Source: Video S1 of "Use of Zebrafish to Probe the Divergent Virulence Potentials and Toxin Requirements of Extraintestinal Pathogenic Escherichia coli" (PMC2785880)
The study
The authors use zebrafish embryos as hosts for extraintestinal pathogenic E. coli and related strains. Bacteria are microinjected at 48 h post fertilization either into the pericardial cavity, a fluid-filled sac surrounding the heart, as a local infection model, or into the blood, as a systemic model.

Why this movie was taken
It documents the injection procedure at the pericardial site. One embryo receives about 10,000 CFU of MG1655, a K12 laboratory strain, in PBS. The bacteria carry pGEN-GFP(LVA), so they constitutively make a destabilized GFP (half-life about 40 min) that marks live or recently live bacteria. According to the methods, embryos are dechorionated, anaesthetised with tricaine and embedded in low-melt agarose, and about 0.5 to 2 nl is injected with a micromanipulator. Live videos were taken with a digital camera on a stereomicroscope. The view is a single panel that looks grey; the illumination is not stated. Frame interval, duration and scale are not given.

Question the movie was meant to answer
Where is the labelled bacterial suspension seen during and after injection, and does its distribution change within the clip?

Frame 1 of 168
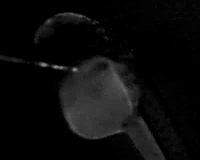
The system is a two-day-old zebrafish embryo about to become a host. The large rounded yolk, its glow probably autofluorescence or scattered light, narrows into the yolk extension toward the tail. The curved band above it is probably head tissue arching over the dark, pigmented eye. Between head and anterior yolk, the dark region should hold the pericardial cavity, a thin-walled, fluid-filled sac in which the heart beats; neither the wall nor the heart can be resolved here. At this age, as known from other work, circulation is running and defence rests on innate immunity, with macrophages and neutrophils but no mature adaptive response. In zebrafish, macrophages engulf microbes efficiently from body fluids, while neutrophils are better at clearing microbes on surfaces (PMC6049935), so where the dose lands should influence which phagocytes can deal with it.

MG1655 is a laboratory K12 strain, and its unstable GFP marks bacteria that are alive or recently were. The clip tests whether the dose enters the sac and stays there.

The embryo appears not yet to have received the dose: the brightest signal lies in separate patches along the needle, up to its tip at the front margin of the yolk, probably bacterial suspension still inside the glass. No comparable signal fills the pericardial region. One projected view cannot show whether the tip has already pierced the wall.

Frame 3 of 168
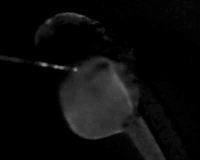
The host has still not visibly received its dose. The GFP signal stays in the same patches along the needle, ending in a single bright spot at the front margin of the yolk, and no plume or diffuse glow spreads from that spot into the presumed pericardial region. The bacteria are therefore probably still held in the glass. A pressure pulse strong enough to deliver a nanolitre or so should push the suspension out as a body, whereas bacterial swimming or diffusion would do little over so few frames.

The dark patch at the anterior end of the yolk looks more elongated than before. It could be shadowed by the beating heart or by tissue pressed by the needle, but compression smoothing in the first frame makes this small change unreliable, so it cannot yet be read as a heartbeat. The unchanged yolk outline gives no sign that the needle is deforming the embryo.

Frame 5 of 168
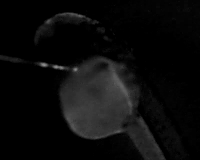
The embryo and the bacterial suspension show no visible change over this interval, so the dose still appears to be held in the needle. The GFP patches keep their spacing, and the spot at the tip neither grows nor sends signal into neighbouring tissue. Suspension being expelled should shift or drain the patches and add a spreading glow beyond the tip, so the pressure pulse has probably not come yet. A release too small or too dilute to see over the yolk's own glow cannot be excluded.

The dark patch at the front of the yolk stays in place, with edges varying only slightly between frames, so the elongation noted earlier is not a sustained change. A beating heart could make such edges flicker, but these variations are too small to establish a rhythm, and the yolk outline again shows no indentation.

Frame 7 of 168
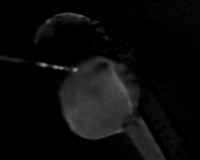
The embryo and the bacterial load stay essentially as they were, so the dose most likely has not yet been expelled. The GFP patches along the needle keep their order and spacing. The spot at the tip is brighter than in the previous frames, but it stays the same size and in the same place, and no signal extends beyond it into the presumed pericardial region. That points to frame-to-frame flicker rather than suspension gathering at the opening.

The steady patches suggest that fluid in the glass is nearly still, with the back-pressure at the tip probably balanced until the operator applies a pulse. Growth or loss of the unstable GFP, which take tens of minutes, should not alter the signal over so few frames. The embryo neither twitches nor shifts on its yolk, as expected under tricaine and agarose, though this also fits a needle that is resting rather than advancing.

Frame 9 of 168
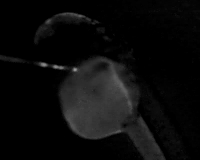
The embryo and the bacteria show no visible change over this interval, so the dose has most likely still not been expelled. The GFP-bearing patches keep their places along the needle, and the spot at the tip keeps its size and stays at the front margin of the yolk, with only small flicker in brightness. Suspension pushed into the pericardial fluid should have spread or stayed beyond the opening, and no such signal appears.

The dark area at the front of the yolk also persists in place, which suits a fixed fold or shadow at the yolk–heart boundary better than a contracting chamber, although sparse sampling and compression could hide a beat. The yolk keeps its contour, so the tissue shows no sign of yielding to an advancing needle.

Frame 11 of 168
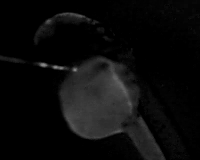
The embryo still shows no sign of having received its dose. The GFP-bearing patches hold their order and spacing along the needle, and the tip spot stays at the front margin of the yolk, slightly dimmer but with no signal spreading ahead of it. If that dimming meant bacteria leaving the glass, the patches behind should advance or a glow should appear in the presumed pericardial region. Neither happens, so it is more likely image flicker.

At the front of the yolk, the dark area keeps its place and extent within the frame-to-frame noise, and the yolk outline stays put. This again suits a fixed fold or shadow better than a contracting chamber, so the heart cannot be followed through it.

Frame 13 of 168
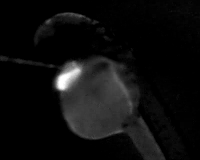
The bacteria have now entered the embryo's front end in one rapid push. Within a single frame step the GFP patches along the needle vanish, leaving only a faint even line in the glass, and a bright body appears at the tip against the front face of the yolk. About two thirds of the added signal arrives in that step and nearly all the rest in the next. The yolk's own glow barely changes, so this is suspension moved by the pressure pulse; growth or new GFP synthesis would be far too slow.

The bacteria take up a wedge, broad ventrally and narrow toward the heart region, with a fainter lobe on the head side. In the second step the wedge itself grows, chiefly at its ventral end and yolk side, and the lobe brightens, so the pulse is still filling the space. A smooth outline that follows the yolk surface suggests fluid held in the pericardial sac, rather than a round bolus within yolk. A leak trapped between skin and agarose is less likely but not excluded. The lobe may be dimmer because the sac is thinner there or because the unseen heart takes up part of it.

The sac therefore probably reaches further down the yolk's front than I first placed it.

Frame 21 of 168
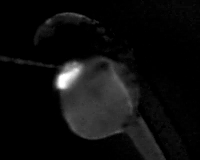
The bacteria stay where the pressure pulse left them, held against the front of the yolk, while the suspension redistributes slightly within that space. The fainter lobe on the head side becomes brighter and broader, and the upper arm of the bright wedge softens into it, so some bacteria are probably being mixed out of the dense pool. The wedge is near saturation, however, and could lose signal unnoticed.

The border between wedge and lobe also shifts, straighter in some frames and more indented in others. A heart beating inside the sac could do this by displacing and stirring the fluid, and its volume would exclude bacteria and explain why the lobe is dimmer. That is a guess: no chamber is visible, and the sampling gives no rhythm.

The GFP signal does not enter the yolk or appear along the trunk, which supports confinement in the pericardial sac, with no detectable spill into the blood. The needle is still in place, and no growing plume marks a leak along it.

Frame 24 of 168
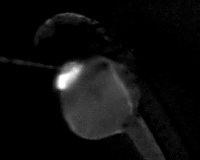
The bacteria stay confined to the same space at the front of the yolk, but the suspension inside it keeps shifting. The head-side lobe first holds a small bright patch, then becomes dimmer and more even, while the upper arm of the dense pool ends in a broader, brighter knob beside it. The ventral end hardly moves. The lobe's outer outline also holds, so the change looks like local displacement within a closed sac rather than further filling or a leak.

That weakens my earlier picture of the lobe brightening steadily by mixing: some of its signal comes and goes. A beating heart pushing fluid aside would probably act at this upper end, where the sac meets the heart region, but residual swirling from the injection could do the same, and no chamber or repeated cycle is visible. The yolk and trunk gain no GFP signal, so no spread beyond the sac is detectable yet.

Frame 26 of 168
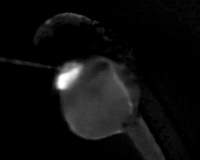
The bacteria stay in the same space at the front of the yolk, and only the upper part of the pool changes shape. The knob at the end of its upper arm smooths into an even taper within two frames, and the head-side lobe becomes more uniform beside a straighter border. The ventral end and the outer outline hold, so the knob was a passing local displacement rather than bacteria collecting there. Fluid moved by an unseen heartbeat would fit, as would swirling left from the pressure pulse. Swimming by individual cells is unlikely to reshape so much of the pool this quickly.

A very faint haze lies between the needle tip and the lobe, but it is close to compression noise and does not establish a leak. The yolk and trunk gain no GFP signal, so the dose still appears local. The darker band at the front of the yolk broadens slightly, within its earlier variation, and gives no rhythm.

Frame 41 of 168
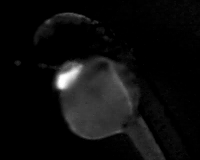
The embryo now holds its dose without the needle, at the cost of a small spill. The needle is withdrawn over about three frames. A bright spot first shows inside the head-side lobe, next sits at the sac's edge, and in the following frame lies outside the embryo as a GFP-bearing clump, while the faint line in the glass disappears. The spot's path suggests that the tip dragged bacteria out with it, although suspension left on or in the glass would look similar in projection.

The clump continues outward along the needle's former path, fast at first and then much more slowly, and dims. Behind it a fainter trail grows back toward the lobe, so some suspension is probably also being squeezed through the puncture by pressure in the filled sac. My earlier finding of no leak therefore holds only up to withdrawal.

The dense pool keeps its place against the yolk, and the signal in the sac falls by only about 3% of what was added, so most of the dose remains, though a saturated core could hide a larger loss. The dimmer lobe varies in step with earlier shifts, so it does not prove drainage. The yolk and trunk still gain no signal.

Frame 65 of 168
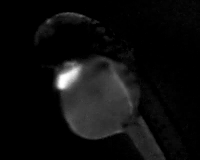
The spill from the puncture first grows and then abruptly withdraws, while the sac keeps most of its visible bacteria. The detached clump speeds up again and leaves the field, so it is carried off rather than seen to fade out. Meanwhile the trail outside the embryo nearly doubles in brightness and gathers into a patch at its outer end, which means suspension kept escaping after the needle had gone.

Then, within about five frames, most of that trail is lost: its outer end fades first, its signal shifts back toward the embryo, and part of it collects at the mouth of the puncture, leaving a barely visible thread. Such a fast reversal fits fluid being drawn back along the needle track, perhaps as sac pressure eases or the embryo relaxes. Drift out of focus is another possibility; loss of GFP is far too slow.

Inside, the head-side lobe is patchier, brighter along its outer edge and dimmer next to the pool. This dim gap has now recurred about every eight frames, which strengthens the case for heartbeat over leftover injection swirl, though no chamber is resolved. The yolk and trunk still gain no signal.

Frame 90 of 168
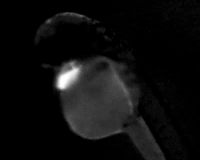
The sac still holds its visible dense pool of bacteria, and signal is moving out along the needle track again. The thread outside the embryo, barely visible before, is brighter and thicker, and a diffuse patch forms at its outer end, where the earlier one lay. As the patch grows, the signal gathered at the mouth of the puncture falls, so much of this material probably comes from there, with or without fresh suspension seeping from the sac. Because the patch re-forms in the same place, the needle has probably left a channel in the agarose that guides the escaped fluid.

Inside the sac, the dim gap between the head-side lobe and the dense pool opens, fills and reopens about every eight frames. The pool's ventral end moves only very slightly, but it does so in the same rhythm and brightens as the gap darkens, so the whole pool is rocked a little. This steady back-and-forth favours the heartbeat over leftover injection swirl, which should fade. In zebrafish, the heartbeat is known to generate flow in the pericardial fluid (PMC7754311). Yet the thread brightens smoothly rather than in pulses, so individual beats are not seen to pump bacteria through the hole. The yolk and trunk gain no GFP signal, so spread into the embryo remains undetected.

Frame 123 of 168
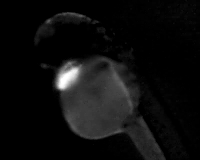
The heartbeat is now the best explanation for the stirring inside the sac. The dim gap between the head-side lobe and the dense pool opens, fills over the next few frames and reopens about eight frames later, and the spacing varies by less than a frame or so from cycle to cycle. The ventral end of the pool shifts only slightly, in the opposite phase. An organ that swells and shrinks in place would produce this, and the heart is the obvious candidate, although no chamber is resolved and the unknown frame interval gives no rate.

Across many such cycles, the pool's core and total signal hold, so the bacteria are not visibly mixing away. The pool's shape does change slowly: the notch on its head side fills in and the club becomes a more even oval, while the lobe loses signal near its heart end. The beat therefore seems to add a small net drift to a mostly reversible motion.

Outside, the escaped bacteria form a small rounded patch joined to the embryo by a faint thread. The patch brightens gradually and hardly moves, which suggests a little continued seepage into a confined needle track. The yolk and trunk still gain no visible signal.

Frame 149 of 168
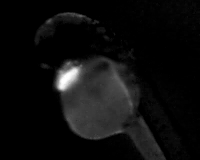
The heart, as the likely driver, keeps pushing the bacteria-laden fluid back and forth without dispersing the dense pool. Over about eight frames, the head-side lobe fades and flattens against the pool as the dim gap closes, then its bright outer patches and the gap return, while the ventral end stays almost still. The recurrence at a similar spacing strengthens the heartbeat reading, although no chamber is resolved.

Beneath this rhythm, the lobe's average brightness falls by about a tenth, mostly near its heart end, while the signal in the sac as a whole stays within about one percent. The bacteria are therefore probably moving from the lobe into the edges of the pool, which continues to round into an oval, rather than leaving the sac. In so small a sac, viscous flow probably largely reverses with each beat, so only a slow net drift remains; saturation in the core could still hide slow loss.

Outside, the escaped patch holds its brightness and place while its thread to the embryo fades until barely traceable. The supply from the puncture has probably nearly stopped, leaving bacteria trapped in the needle track. The yolk and trunk gain no detectable GFP signal, so the visible dose remains local.

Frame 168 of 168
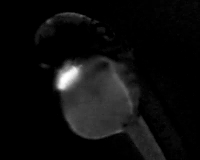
The sac ends the clip still holding its visible dose, while its fluid is pushed back and forth as before. The head-side lobe lies flat against the dense pool for several frames, reappears as a separate patch with a dim gap, then merges again into a smooth haze by the last frame. That repeat fits the heartbeat, though no chamber is resolved. At the pool's upper end, a small tail of signal along the yolk alternates between a bead and a thin streak, so bacteria there are probably being moved by the same pulsation. It does not lengthen over the cycle, so it is not evidence of escape toward the veins.

Outside, the spilled patch keeps its brightness and place, with almost no thread to the embryo. Leakage has probably stopped or become too dilute to see, and the escaped bacteria stay where the needle track holds them instead of dispersing.

The yolk and trunk gain no visible GFP signal. The dose therefore appears local, apart from the small spill, but a few bacteria in the blood would be missed, and the clip cannot show survival or clearance.

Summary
A two-day-old zebrafish embryo receives GFP-labelled E. coli in what is most likely its pericardial sac. Through frame 11 the bacteria stay in the needle. By frame 12 about two thirds of the added signal has been delivered, and by frame 13 nearly all, as a dense pool against the front of the yolk with a dimmer lobe on the head side. The needle is withdrawn over frames 31 to 33 and appears to drag a clump of bacteria out of the sac; the clump leaves the field by about frame 44. A trail along the needle track brightens until frame 58, mostly withdraws toward the embryo by frame 63, then grows back into a small patch by frame 90. From then on the patch brightens slightly and stays in place, while its thread to the embryo fades.

The dense pool stays in place and slowly rounds from a club into an oval. Between it and the lobe, a dim gap opens and fills about every 8.3 frames from injection to the end. The rhythm is confined to the bacteria-filled space, and the ventral end of the pool follows it weakly in opposite phase. Its steadiness favours the beating heart over leftover injection swirl, although no chamber is resolved. The flow is probably largely reversible, so it moves bacteria back and forth with only a slow net drift. Real times are unknown because the frame interval is not given.

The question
The movie answers this largely. The labelled suspension is in the needle in frames 1 to 11, then by frame 13 in a compact space at the front of the yolk that fits the pericardial sac, where it remains through frame 168. Its distribution does change: the lobe shifts rhythmically and loses about a tenth of its average brightness late in the clip, the pool changes shape, and a small amount lies outside after withdrawal. The sac signal drops by only about 3% of what was added at withdrawal and later recovers, so most of the visible dose stays. No GFP signal becomes visible in the yolk or trunk in the 156 frames after delivery. In the paper's blood-injection movie, signal appears in the head within about ten frames of delivery and more than doubles along the trunk within about 60, although the two movies' frame intervals are not known to match. The sac wall is not resolved, the view is a single projection, the pool's core is saturated, and a few bacteria in blood would be missed, so exact compartment, retained dose and bacterial survival remain unproved.

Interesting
First, the lobe's rhythm suggests that bacteria-laden fluid reports the heartbeat. I am very confident of the rhythm and fairly confident of its cause: in the paper's uninfected embryo, a regular pulsation is strongest in the pericardial region, and the heartbeat is known to generate pericardial fluid flow in zebrafish (PMC7754311). Simultaneous high-speed imaging of a labelled heart, with the beat slowed or stopped, would test it.

Second, the dense pool persists beside this moving fluid through about 19 cycles, with only slow reshaping. Poor mixing could expose the pericardial lining and arriving phagocytes to uneven bacterial doses. Confidence is moderate, because saturation hides gradients in the core and the clip is probably short. Unsaturated optical sectioning, comparing bacteria with inert beads of similar size and with a soluble dye, would show whether flow, settling or bacterial behaviour holds the pool together.

Third, spilled signal follows withdrawal, grows, withdraws toward the embryo and grows again in the same place, so the puncture and needle track may stay open for a while and delivered dose may vary between embryos. I am fairly sure material lies outside and that its movement reversed, but unsure of the cause, and the spill shows no beat-by-beat pumping. Plating embryos and surrounding medium immediately after injection, alongside imaging of a labelled skin layer, would measure loss and closure.

